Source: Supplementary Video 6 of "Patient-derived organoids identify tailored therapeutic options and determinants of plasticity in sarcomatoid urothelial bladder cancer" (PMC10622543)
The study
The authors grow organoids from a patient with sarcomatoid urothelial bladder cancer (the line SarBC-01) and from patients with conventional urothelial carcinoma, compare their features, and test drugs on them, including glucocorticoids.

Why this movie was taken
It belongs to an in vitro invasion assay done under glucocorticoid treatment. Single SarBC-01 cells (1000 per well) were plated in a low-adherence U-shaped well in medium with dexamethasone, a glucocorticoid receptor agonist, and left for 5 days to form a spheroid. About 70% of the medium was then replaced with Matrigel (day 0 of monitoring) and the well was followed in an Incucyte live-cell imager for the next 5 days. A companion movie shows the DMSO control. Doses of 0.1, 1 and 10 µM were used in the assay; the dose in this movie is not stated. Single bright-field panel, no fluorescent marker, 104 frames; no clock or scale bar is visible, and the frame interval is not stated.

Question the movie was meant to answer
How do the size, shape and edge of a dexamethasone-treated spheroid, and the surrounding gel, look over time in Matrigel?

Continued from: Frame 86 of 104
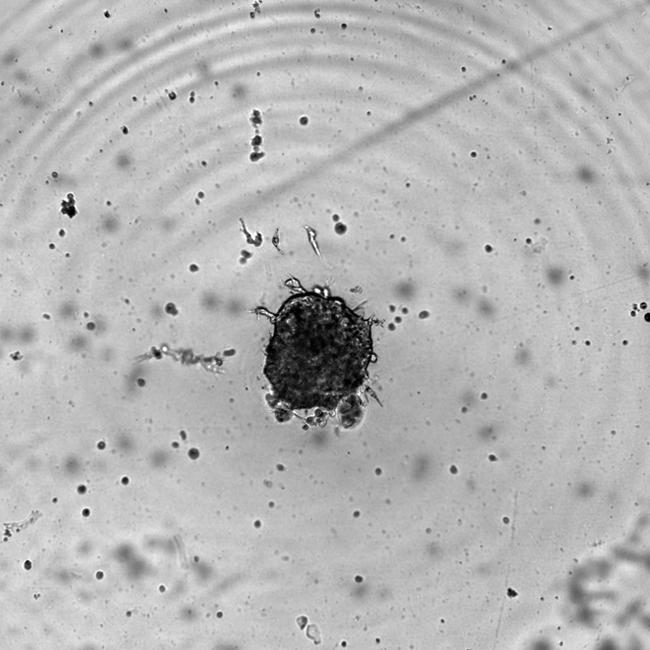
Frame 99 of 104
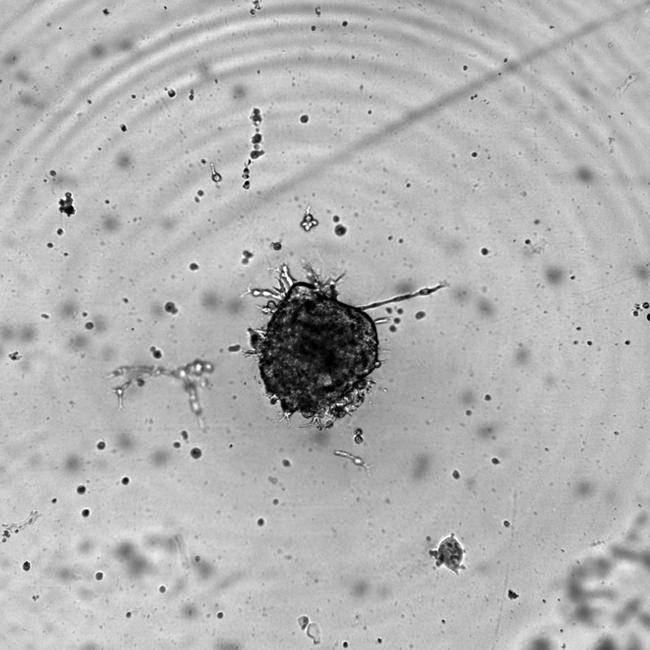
The spheroid has released its largest invader: the granular lobe at the lower edge breaks away as one unit. It stretches outward, spreads into a triangle, then moves off at about a quarter of a spheroid-width per frame, trailing a thin tether that fades. It rounds up and nearly stops around frames 91–94, then sets off again and turns sideways, alternating between round and spiky shapes, and ends about one and a half spheroid-widths from where it began. This stop-and-go suggests it repeatedly loses and regains grip. Its single outline favours a giant cell, known in sarcomatoid tumours, though a compact cluster remains possible, since the bulge it came from was lobed.

A small body left where the tether ran may be a torn remnant, while a slender spindle near it moves outward. On the upper side flank, a long, beaded strand extends over half a spheroid-width, still rooted. The first escapee branches into a T.

The top escapees diverge: two round up, one into a four-lobed form (blebbing, division or death), while the third splits in two at frame 87 and both parts keep moving outward, as two cells separating or daughters of a division might. The body remains cohesive and about a tenth broader, so under dexamethasone invasion now runs alongside cohesion.

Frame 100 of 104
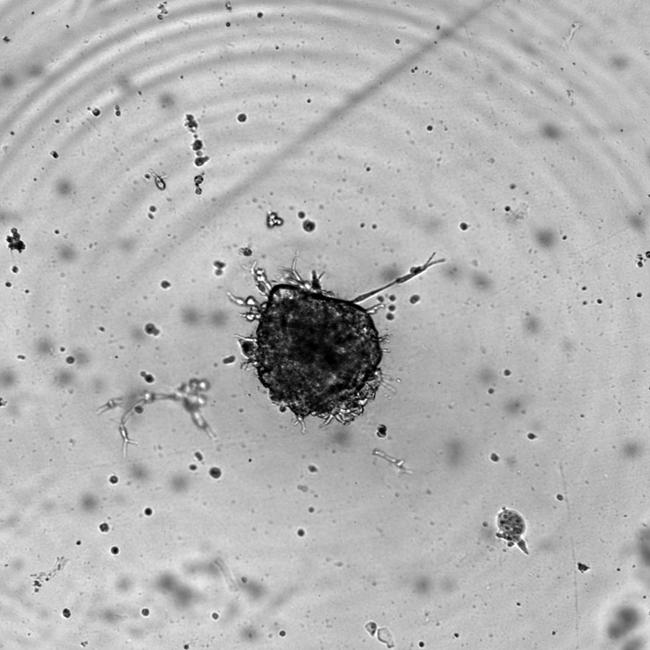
The spheroid and its escaped cells mainly remodel in place over this step; little true migration is visible. The spheroid, cells, gel-held bodies and scratch in the plastic all turn together by about ten degrees, so this is not tissue rotation or collective migration. The whole view is also stretched by about a tenth along one direction, so the spheroid's apparently sudden enlargement is not growth.

Relative to their neighbours, the granular invader almost stays put but rounds up, with one tapered process left. It has probably released most of its matrix contacts while keeping one, continuing its alternating grip. The slender spindle below the spheroid moves outward a little. The long strand on the upper side flank stays rooted and its tip splits into two prongs, consistent with actin-driven probing in two directions. The four-lobed body loses its spike and looks more compact, without resolving division, blebbing or death. A triangular edge cell opposite the strand points outward more clearly, and fine processes show at the lower side.

Once the stretch is allowed for, the body's size is unchanged, so dexamethasone-treated cells still combine cohesion with active invasion.

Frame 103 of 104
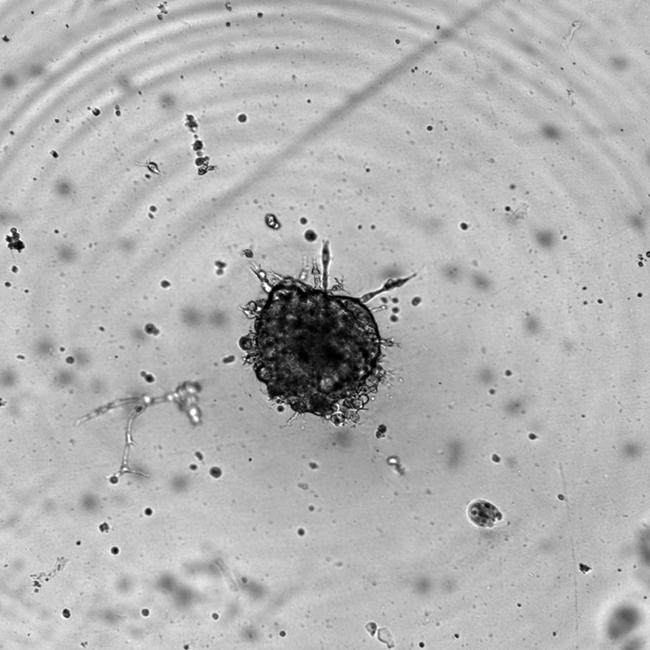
The spheroid's edge cells are still trading one leader for another. At the top, a short stub lengthens within these few frames into a thick, rooted spindle about a third of the spheroid's width long, probably a cell elongating outward. Beside it, the long upper-flank strand loses its forked tip, shortens and thickens toward its base, as if front adhesions failed and actomyosin pulled it back. The triangular edge cell rounds up, and round bodies replace many spikes at the lower edge: detaching cells or blebs, live or dying.

The granular invader retracts its last process and moves about a quarter of a spheroid-width, partly back toward the spheroid, while neighbouring gel-held bodies stay put. That process pointed away from its travel, so it was probably a trailing tail and not the renewed grip I suggested. Rounded movement hints at amoeboid migration, though recoil is possible.

The first escapee extends its outer branches, while the slender spindle shortens. The body keeps its width, so dexamethasone-treated cells remain both cohesive and invasive.

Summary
SarBC-01 cells cohere as a spheroid while edge cells probe the Matrigel, probably with actin protrusions, integrin grip and actomyosin pulling. The spheroid starts smooth and ovoid (frame 1). Fine processes appear by frames 9–16, then extend, branch and withdraw around much of the border through frame 60. Gel-held bodies report traction: near ones are drawn inward, the effect fades with distance, a spindle hauls in a clump (frames 48–50), and one body reverses to follow an outgoing strand (after frame 48). The first convincing escape comes around frames 63–65, when that strand frees its rear and moves off. Three small bodies, probably cells, leave the top by frame 86, and a large granular body leaves by frame 99. By frame 103, escapees are branched, spindle-shaped or rounded.

The body also enlarges gradually. From frame 1 to 99, its width rises about 1.3-fold and its other axis about doubles, so projected area is roughly 2.6 times larger, including some granular buds at the lower edge. Proliferation is likely, but flattening, loosening or rotation could contribute. From frame 100 the view is turned and stretched by about a tenth, so its sizes cannot be used directly. If the movie spans all five days, a frame is roughly 1.2 hours.

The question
The movie answers the descriptive question clearly for shape, edge and surrounding gel, and partly for size. The treated spheroid changes from a smooth ovoid (frame 1) to a pear-like, spiky body (frame 45), then a larger, rounder one with thick strands and irregular buds (frames 73 and 99). Its gel gains escaped cells by frames 73, 86 and 99. Projected area rises about 1.4-fold by frame 45 and 1.8-fold by frame 73, but volume is unknown; defocused frames such as 15 cannot be used. Dexamethasone has not abolished invasion or enlargement here.

The companion DMSO spheroid starts at nearly the same size but invades far sooner and more widely: it bears processes around most of its border by frame 8, has sent long cells well into the gel by frame 15, and has a dense corona of strands by frame 30. The area covered by spheroid plus connected strands grows roughly 14-fold by frame 60, against about 2-fold here. This fits dexamethasone delaying and limiting invasion more than enlargement, and matches two other bladder cancer lines, where it inhibited invasion while increasing growth (PMC6315905). It is one well per condition, with the dose unstated and equal frame intervals assumed, so replicates are still needed.

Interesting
1. A large granular body leaves as one unit, pauses, then moves on while alternating between spiky and rounded forms (frames 86–103). It could be a polyploid giant cell switching between mesenchymal and amoeboid movement, or a compact cluster. I am moderately sure of the shape switching, unsure of its identity. Nuclear and membrane dyes would settle this; ROCK and protease inhibitors would test the mode.

2. A round cell pushed out at frame 26 blebs, shrinks to a compact, motionless body, and vanishes when a granular cell that had travelled along the border covers it (frame 75). This could be uptake of a dying cell, fusion, recapture or overlap in depth; confidence is low. The lobe left there later becomes the large invader. A death reporter, two colour-labelled populations and 3D imaging would separate these.

3. Most scattered bodies stay rounded in the same gel while spheroid-derived cells elongate, and the first escapee becomes widely branched by frame 103. Contact with the spheroid may support survival or prime invasion, or the scattered bodies may be dead; confidence is moderate for the contrast, low for the cause. Viability dye and embedding live single cells, with and without spheroid-conditioned medium, would test this.

